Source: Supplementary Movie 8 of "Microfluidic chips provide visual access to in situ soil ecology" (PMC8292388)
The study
The authors make transparent silicone (PDMS) and glass chips with an artificial pore space about 7 µm high, open on one side, and bury them in soil or incubate them with soil in the laboratory. They film the microbes and minerals that enter from the soil.

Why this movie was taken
It belongs to the general observations of soil food-web dynamics and follows flagellated protozoa near soil aggregates. The chip was initially filled with liquid malt medium and buried for about two months at 10 cm depth in a deciduous grove in Lund, Sweden (experiment 1). Imaging is bright-field on an inverted microscope, with no fluorescent marker or stain. Right: the microscope recording, scale bar 20 µm. Left: a fixed drawing with a legend, not data: grey, chip structures (the round pillars); brown, soil; light blue, water; green, microfauna. The heading 'Foraging behaviour' is the authors' label. The paper describes its videos as real-time, but no clock is printed and the frame interval is not given for this clip; many frames are repeats.

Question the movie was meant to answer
What do the protozoa do in the pore space, and how, if at all, do they interact with the soil aggregates?

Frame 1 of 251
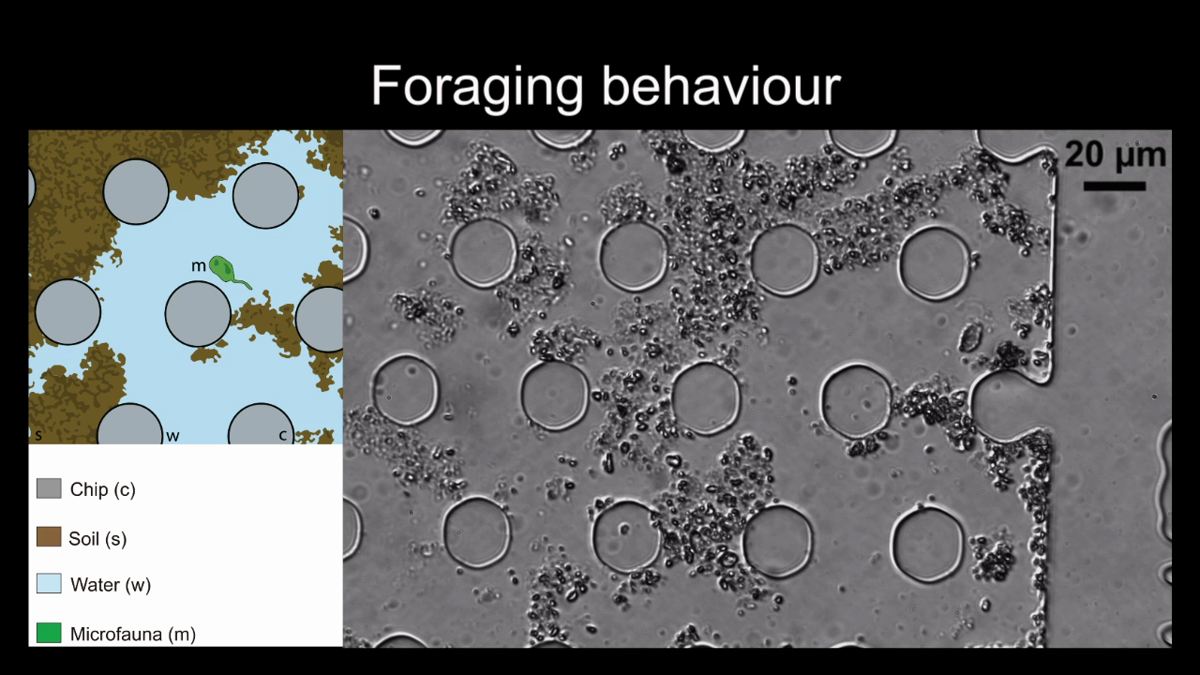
This is a water-filled soil pore community: a flagellated protozoan shares a space about 7 µm high with clumps of mineral grains, organic debris and probably bacteria that have entered from the surrounding soil and lodged between the pillars. In soils generally, small flagellates swim or glide through water films and engulf bacteria, many of them attached to surfaces; their grazing releases nutrients locked up in bacterial biomass (PMC5946010). Aggregates can therefore be feeding grounds, but also obstacles or shelter for prey in crevices too narrow for a protist. The movie asks how the protozoa use this space and whether they visit, probe or disturb the aggregates.

At the start, the pores are continuously wet, with no air–water boundary visible among the pillars, so open water offers routes between the clumps. The likeliest protist is an oval, granular body roughly 11–12 µm long, lying just off a small aggregate beside the chip wall, with a loose round grain only 1–2 µm from its near end. Its granules could be food vacuoles or other inclusions, and its width of about 6 µm nearly matches the chamber height, so it probably has little vertical freedom. A very faint curved line at the end facing away from the aggregate could be a flagellum, but a single frame cannot show whether it moves. Unstained bacteria cannot be told reliably from small mineral grains, so the prey supply is inferred.

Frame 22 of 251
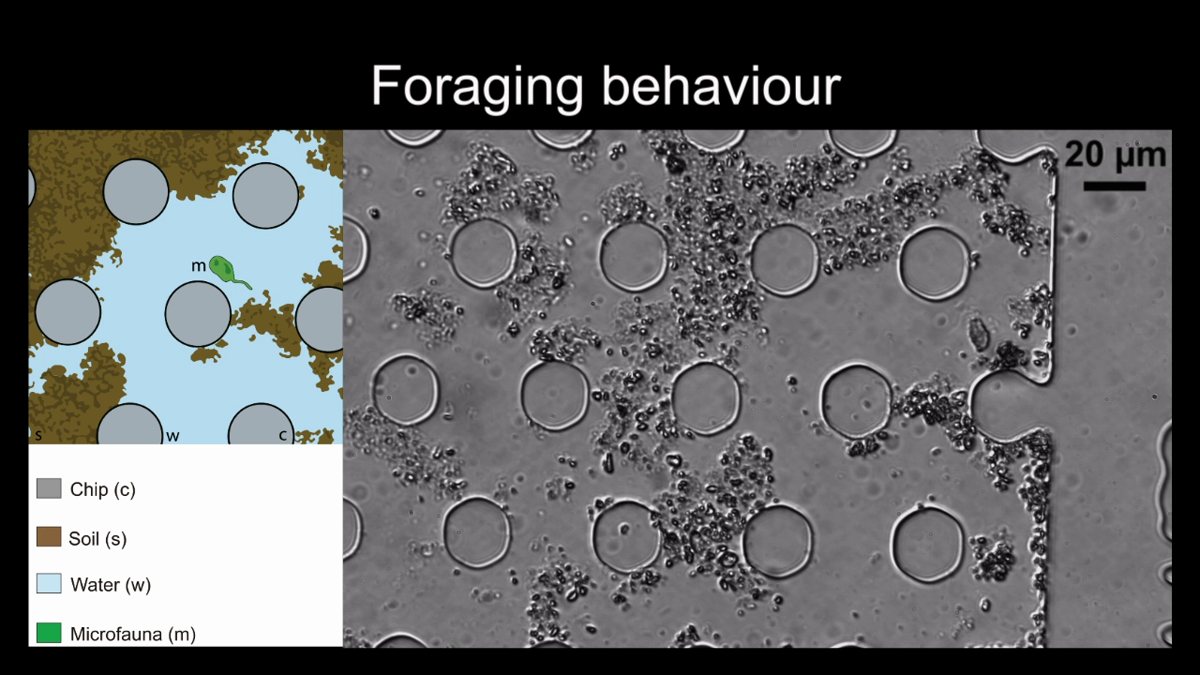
The oval body is very probably a live flagellate reorienting beside the aggregate. It pivots through roughly 45°, swinging the end nearest the aggregate toward the grains while its centre shifts only about 2 µm. From the opposite end a faint filament loops back along the flank and changes shape, most likely a flagellum whose bent beat supplies the torque; at this scale water drag overwhelms inertia, so a cell turns only while something pushes it.

The water itself is moving. Elsewhere among the pillars, suspended specks drift along shared curving lanes, all in the same sense, so a slow current runs through the pore network and attached grains stay put only because they are held. Flow could nudge the cell, but a cell that pivots and hardly travels is not simply being carried. If playback is near real time, Brownian rotation would also be too slow for a body this size.

The loose round grain beside the cell moves about 2 µm away from the chip wall while the compact clump behind it stays fixed. The cell is within a micrometre or two, so contact or its own feeding or swimming current probably moved the grain, though the background flow cannot be excluded. A gap to the main clump remains, and nothing is seen being engulfed.

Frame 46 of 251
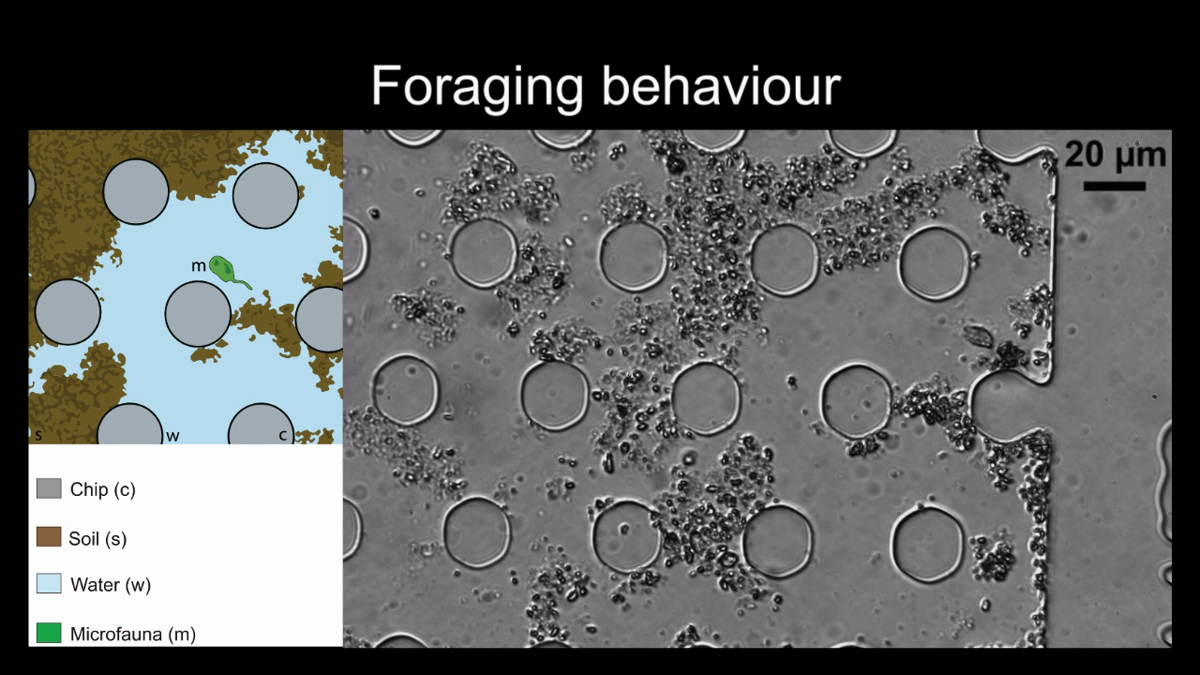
The protist brings its rear end up against the aggregate and then starts to back off, turning all the while. Its centre first moves about 2.5 µm toward the dark clump, closing the gap to under a micrometre about midway through the interval, then returns almost to where it began; the long axis swings through roughly another 45–50°. This is as close as the body comes to the compact clump so far, although true contact cannot be told from a very thin gap.

The flagellum is at the other end: a fine, wavy filament curves away from the tapered end into open water and gradually straightens. The end meeting the aggregate is therefore the one without a visible flagellum, which fits reversing or pivoting against the clump, or a brief rear attachment, better than a front-end feeding probe. In other bacterivorous flagellates the anterior flagellum carries food particles to the mouth (PMC8061765), so feeding at the rear would be unusual, and no uptake is seen.

The dark clump does not shift, so it resists whatever force the cell applies. The loose round grain at its edge stays displaced while the cell is alongside and is drifting back by the end. Much farther off, about 100 µm away, a grain some 5 µm wide lifts off another aggregate near the end; it is too distant for this protist to be the cause, so the current or an unseen organism is likelier.

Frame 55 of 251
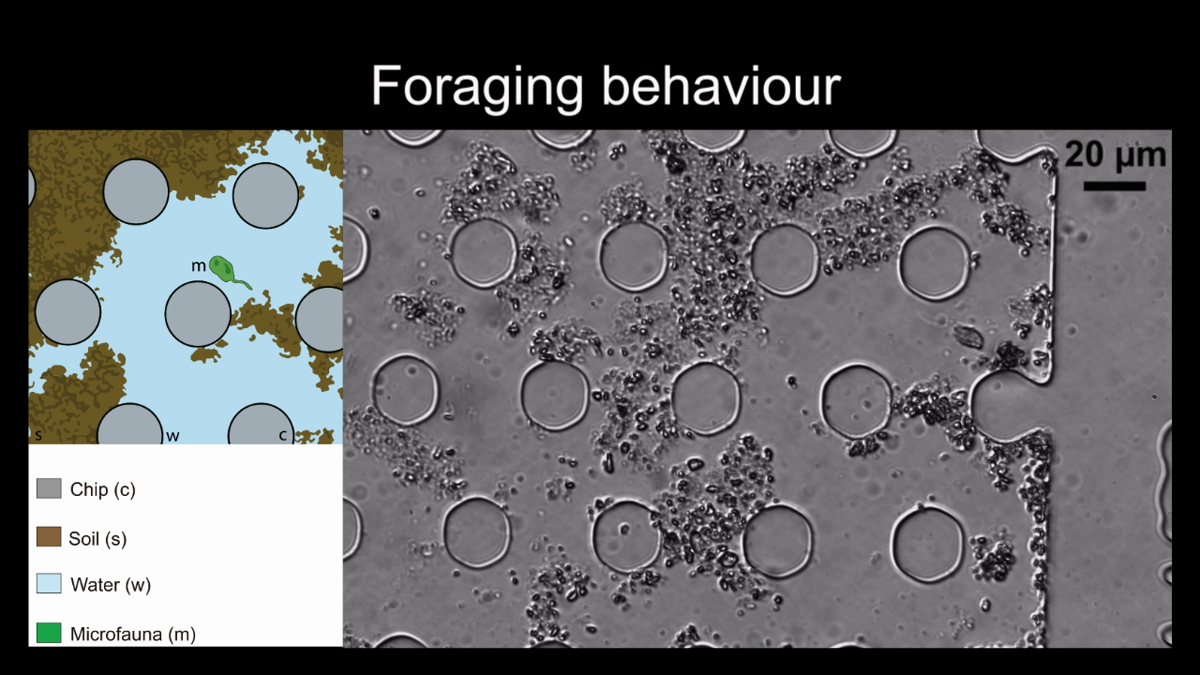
The protist is leaving the aggregate with its flagellum now stretched out ahead of it. The filament, about as long as the cell and gently curved, extends from the tapered end into open water, more clearly than when it was bent. The turning has nearly stopped, and the body shifts about 3 µm toward the flagellum's side, widening its gap from the grains. The tapered end is therefore probably the front, with the flagellum pulling the cell, as an outstretched anterior flagellum does in many soil euglenids and kinetoplastids. The earlier pivoting then looks like the cell re-aiming before departure.

The way out also lies downstream for this part of the pore, so the slow current may help carry the cell. The withdrawal weakens the idea of a firm attachment at the aggregate.

The loose round grain at the clump's edge settles back toward its first position as the cell moves off, which strengthens the link between the cell's presence and that grain's displacement. The compact clump is unchanged and nothing is seen being taken up, so this may be the end of a probing visit, but feeding is not shown. Far away, the grain that had lifted from another aggregate resettles about 7 µm downstream.

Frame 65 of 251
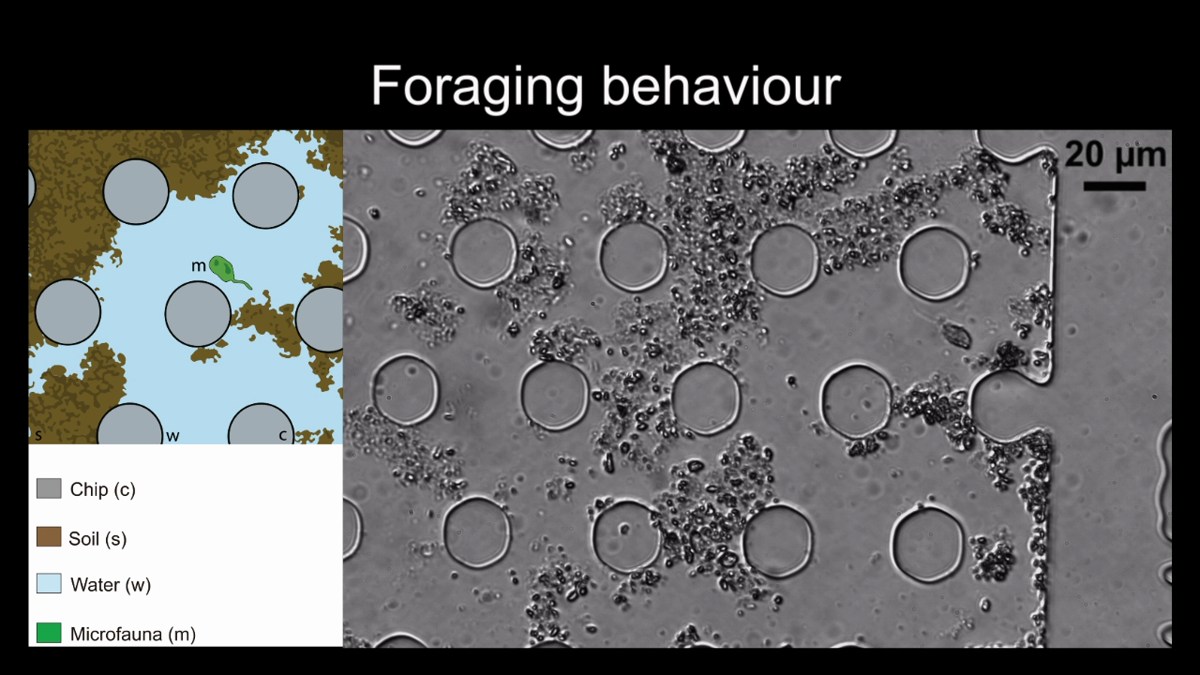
The protist is now travelling flagellum-first, which strengthens the reading that the flagellum marks the front. The body advances about 4 µm into the open water between the pillars at a fairly even pace, and its long axis swings back by only about 10°. The flagellum, roughly as long as the body, stays extended ahead and looks nearly straight near its base.

Steady travel behind an outstretched flagellum resembles gliding in some euglenids, where the flagellum draws the body along a surface; the chip's floor or ceiling could supply that surface here. Swimming with a beat too fast or too fine to resolve would look similar. The course also runs with the slow current through this pore, and the cell's pace of about 0.4 µm per frame is similar to that of drifting specks in neighbouring gaps, so passive transport could account for much of it. Mechanism and taxon therefore stay open.

The compact aggregate left behind keeps its shape and no grain follows the cell. Its loose edge grain is back close to where it started, so the visit's visible effect was local and reversible. Whether bacteria were eaten remains unknown.

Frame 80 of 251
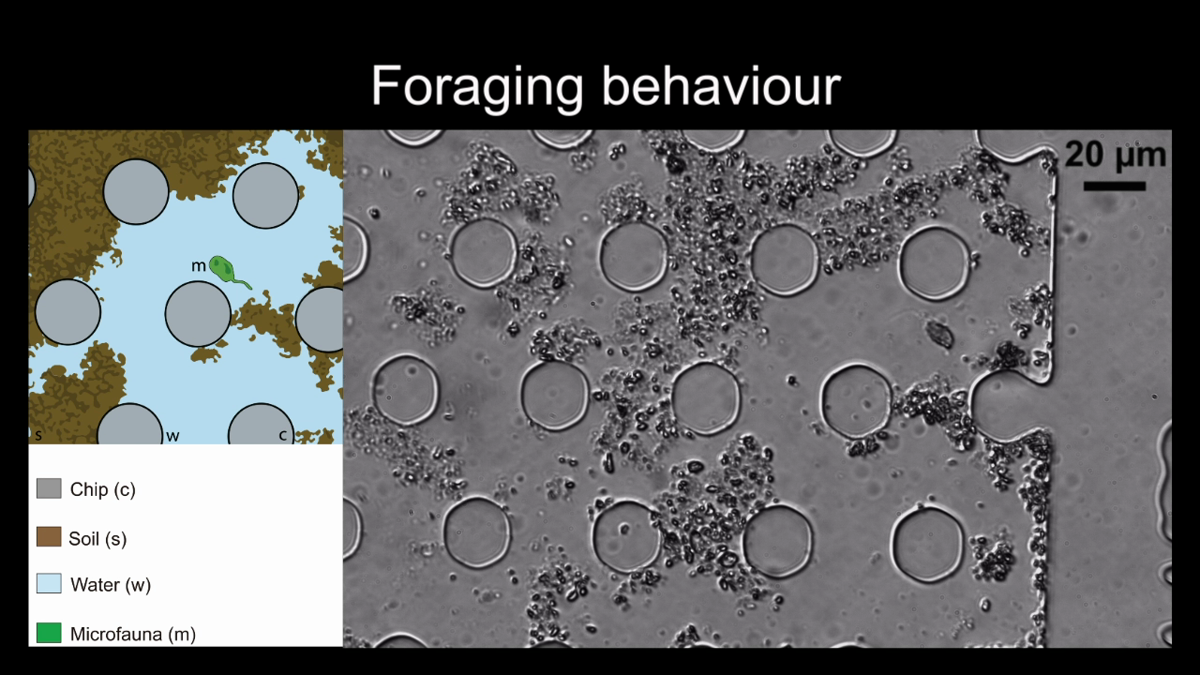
The protist keeps moving away from the aggregate into the water-filled gap between the pillars, advancing about 6 µm, or half a body length, in a fairly even progression. It does not move straight along its body axis: the cell slides obliquely while its long axis turns by less than about 10°, and the flagellum curves over toward the side it is moving to.

Two processes could give that oblique slide. A front flagellum could tow the cell at an angle, perhaps while gliding on the floor or ceiling. Alternatively, the current carries the whole body sideways: a speck near the bridging aggregate drifts in the same general direction at 0.2–0.5 µm per frame, against about 0.4 µm per frame for the cell. Attached grains stay in place, but they are held to each other or to the chip and so say nothing against flow.

The flagellum grows fainter and bends more than before, so the stiff, outstretched form is not constant. It may be bending actively, perhaps to steer, but a tilt out of focus could also hide part of it.

The cell contacts no aggregate here, and no uptake is visible, so this is movement, part of it probably drift, rather than demonstrated feeding.

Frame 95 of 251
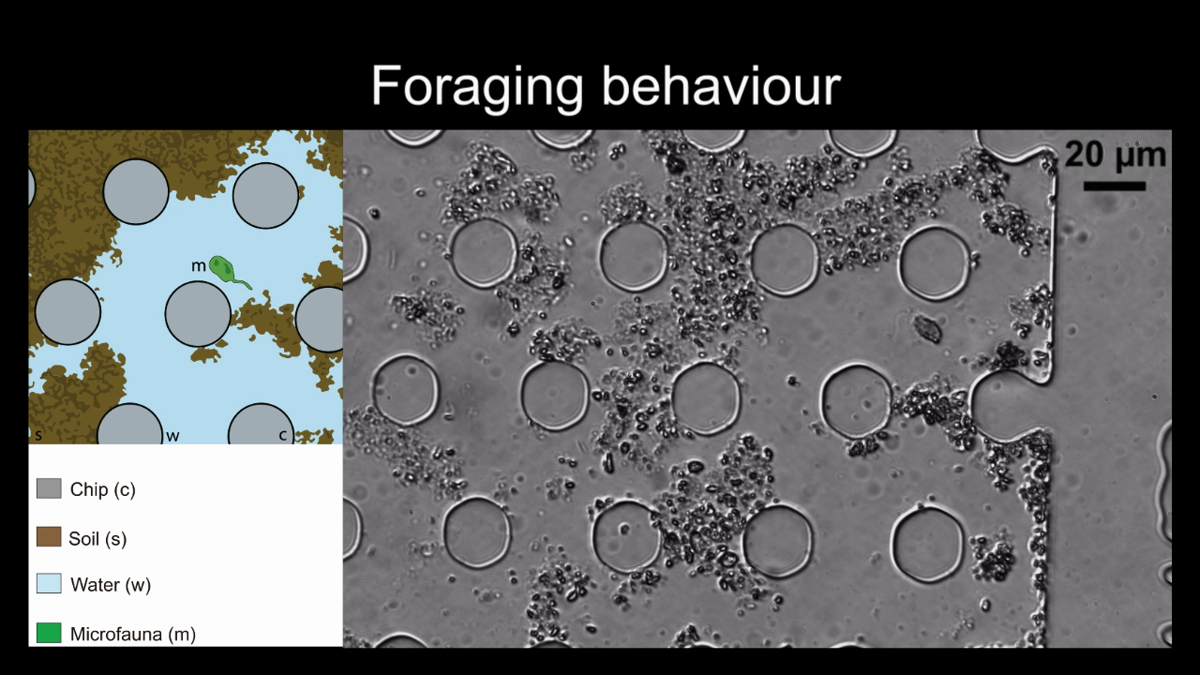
The protist keeps travelling away from the aggregate and then slows, with the nearest pillar a few micrometres to one side. It covers another 4 µm or so, at about 0.3 µm per frame, while its long axis holds its heading to within a few degrees and lies at an angle to the path, so the oblique travel persists.

The flagellum changes most. It was stretched ahead of the cell and now bends over into a hook beside the front end, reaching back toward the body's flank by the end. It has not been lost, and the change suggests that the flagellum is being repositioned before another turn.

If the clip plays in real time at an ordinary video rate, the cell moves at very roughly 8–10 µm/s. Many flagellates swim faster in open water, but this pace cannot be used to choose between gliding and slow swimming, because the specks carried by the current in nearby gaps move about as fast and in the same direction. How much of the travel is the cell's own is unknown.

The cell touches no aggregate and no uptake is visible.

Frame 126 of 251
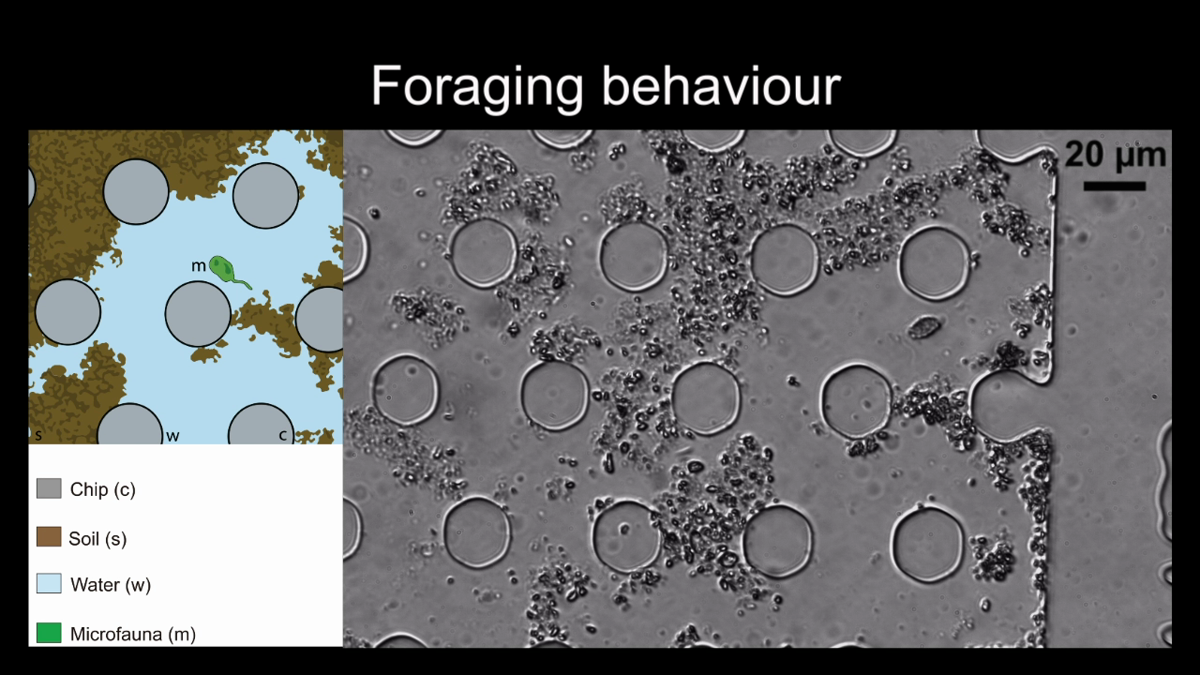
The protist stops travelling and turns again, this time in open water near the pillar. Its centre shifts only about 1 µm while its long axis swings through roughly 70°, slowly at first and fastest at the end, so the front swings away from the pillar above toward the bridging aggregate.

Staying in place is itself active. In the second half of the interval a drifting speck about 10 µm away moves past at about 0.4 µm per frame, and the current that probably helped bring the cell here should still be pushing it. The cell must therefore either thrust against the flow or hold a surface, for instance by a flagellum stuck to the floor or ceiling.

The flagellum stays visible as a curved filament. It sweeps from in front of the cell, around its front side, to an arc pointing toward the bridging aggregate, and the body follows it round. A bent flagellum pushing water sideways probably supplies the turning force, although pivoting about a contact is possible. Turning without an aggregate within the body's reach shows that pivoting is not specific to probing grains.

Farther off, an elongated speck about 5 µm long slides along an aggregate's edge. It follows the lane that other specks use, in the same direction, so it is more probably carried by the water than swimming.

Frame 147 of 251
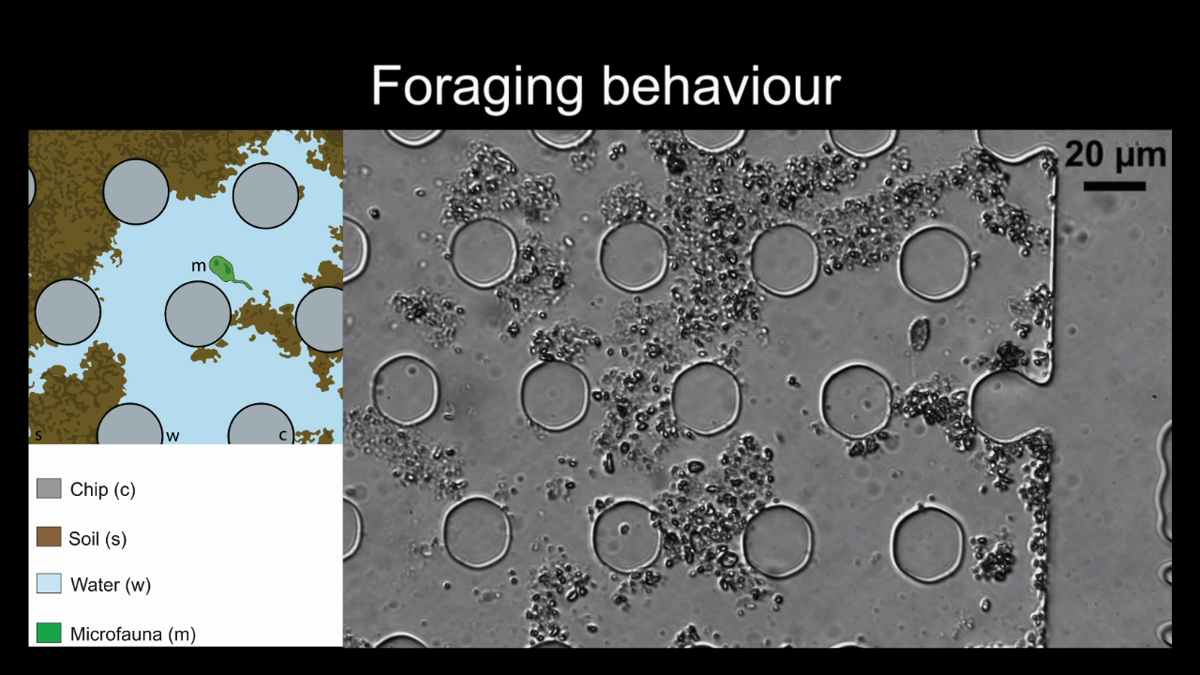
The protist finishes re-aiming and begins a new leg, now toward the aggregate bridging the gap between the pillars. It turns nearly on the spot through about another 60°, and only near the end does its centre move roughly 2–3 µm, partly toward the grains. Its flagellum changes from an arc into a nearly straight filament, about 9 µm long, projecting from the end that faces the aggregate.

This repeats the sequence seen when it left the first aggregate: pivot, extend the flagellum, then advance behind it. The repeat supports a front flagellum that steers when bent and pulls when outstretched, by gliding or by a beat too fine to resolve. This time the body turns across the current instead of pointing down it, so the new heading is the cell's own doing.

The flagellum's tip now lies only about 2–3 µm from the nearest grains, so it could soon sense or contact them, but chance reorientation could give the same heading. Neither contact, grain movement nor uptake is visible. Smaller specks crossing open water farther off keep to the shared drift lanes and are most simply read as carried particles, some of which could be cells.

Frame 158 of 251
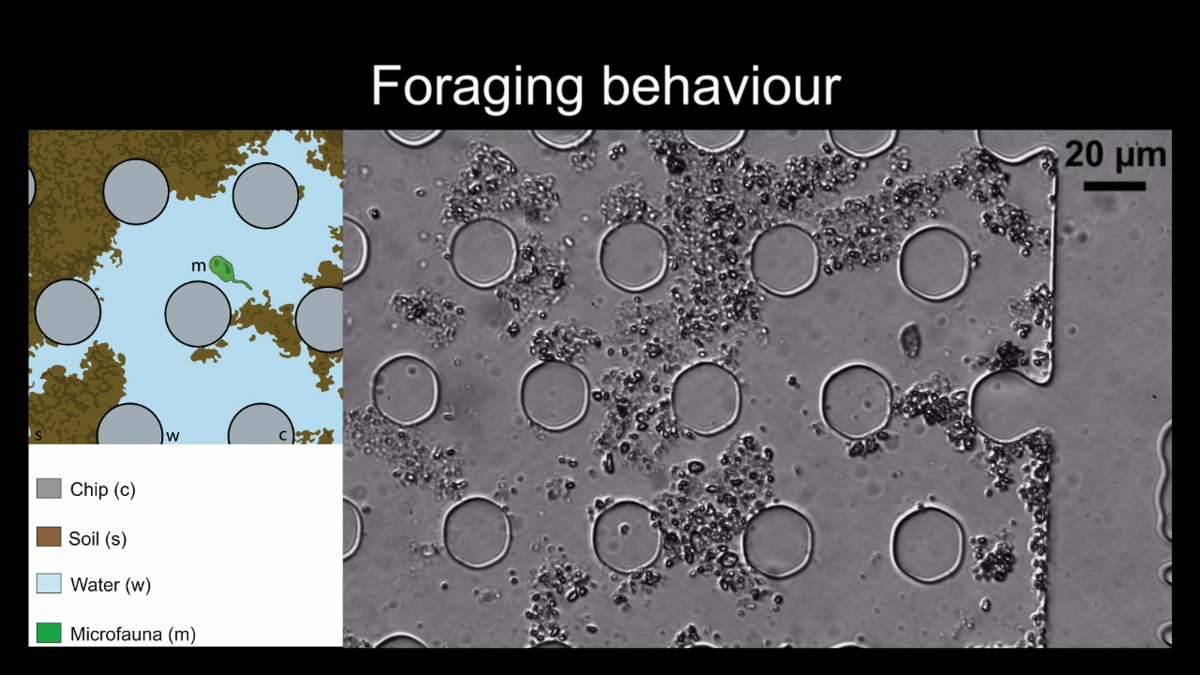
The protist's approach to the aggregate becomes an oblique drift rather than a direct run at the grains. It barely moves at first, then slides about 4 µm, mostly in the second half of the interval, and more toward the neighbouring pillar than toward the aggregate. Its long axis turns by only about 15°. Movement toward the pillar is downstream in this gap, so the slide is probably at least partly the current carrying a cell that is no longer holding its place.

The flagellum stays outstretched and nearly straight during the slow start, then bends sharply to one side as the cell starts to slide, and at the end only a faint hooked stretch is traceable near the front. Bending probably supplies the turning force. This loosens the proposed rule that a straight flagellum accompanies advance: here the straight phase goes with holding station and the bent phase with drifting and turning.

A few micrometres of water still separate the body from the outermost grains, which stay in place. Contact and uptake remain unseen, so attraction to the aggregate is unproven.

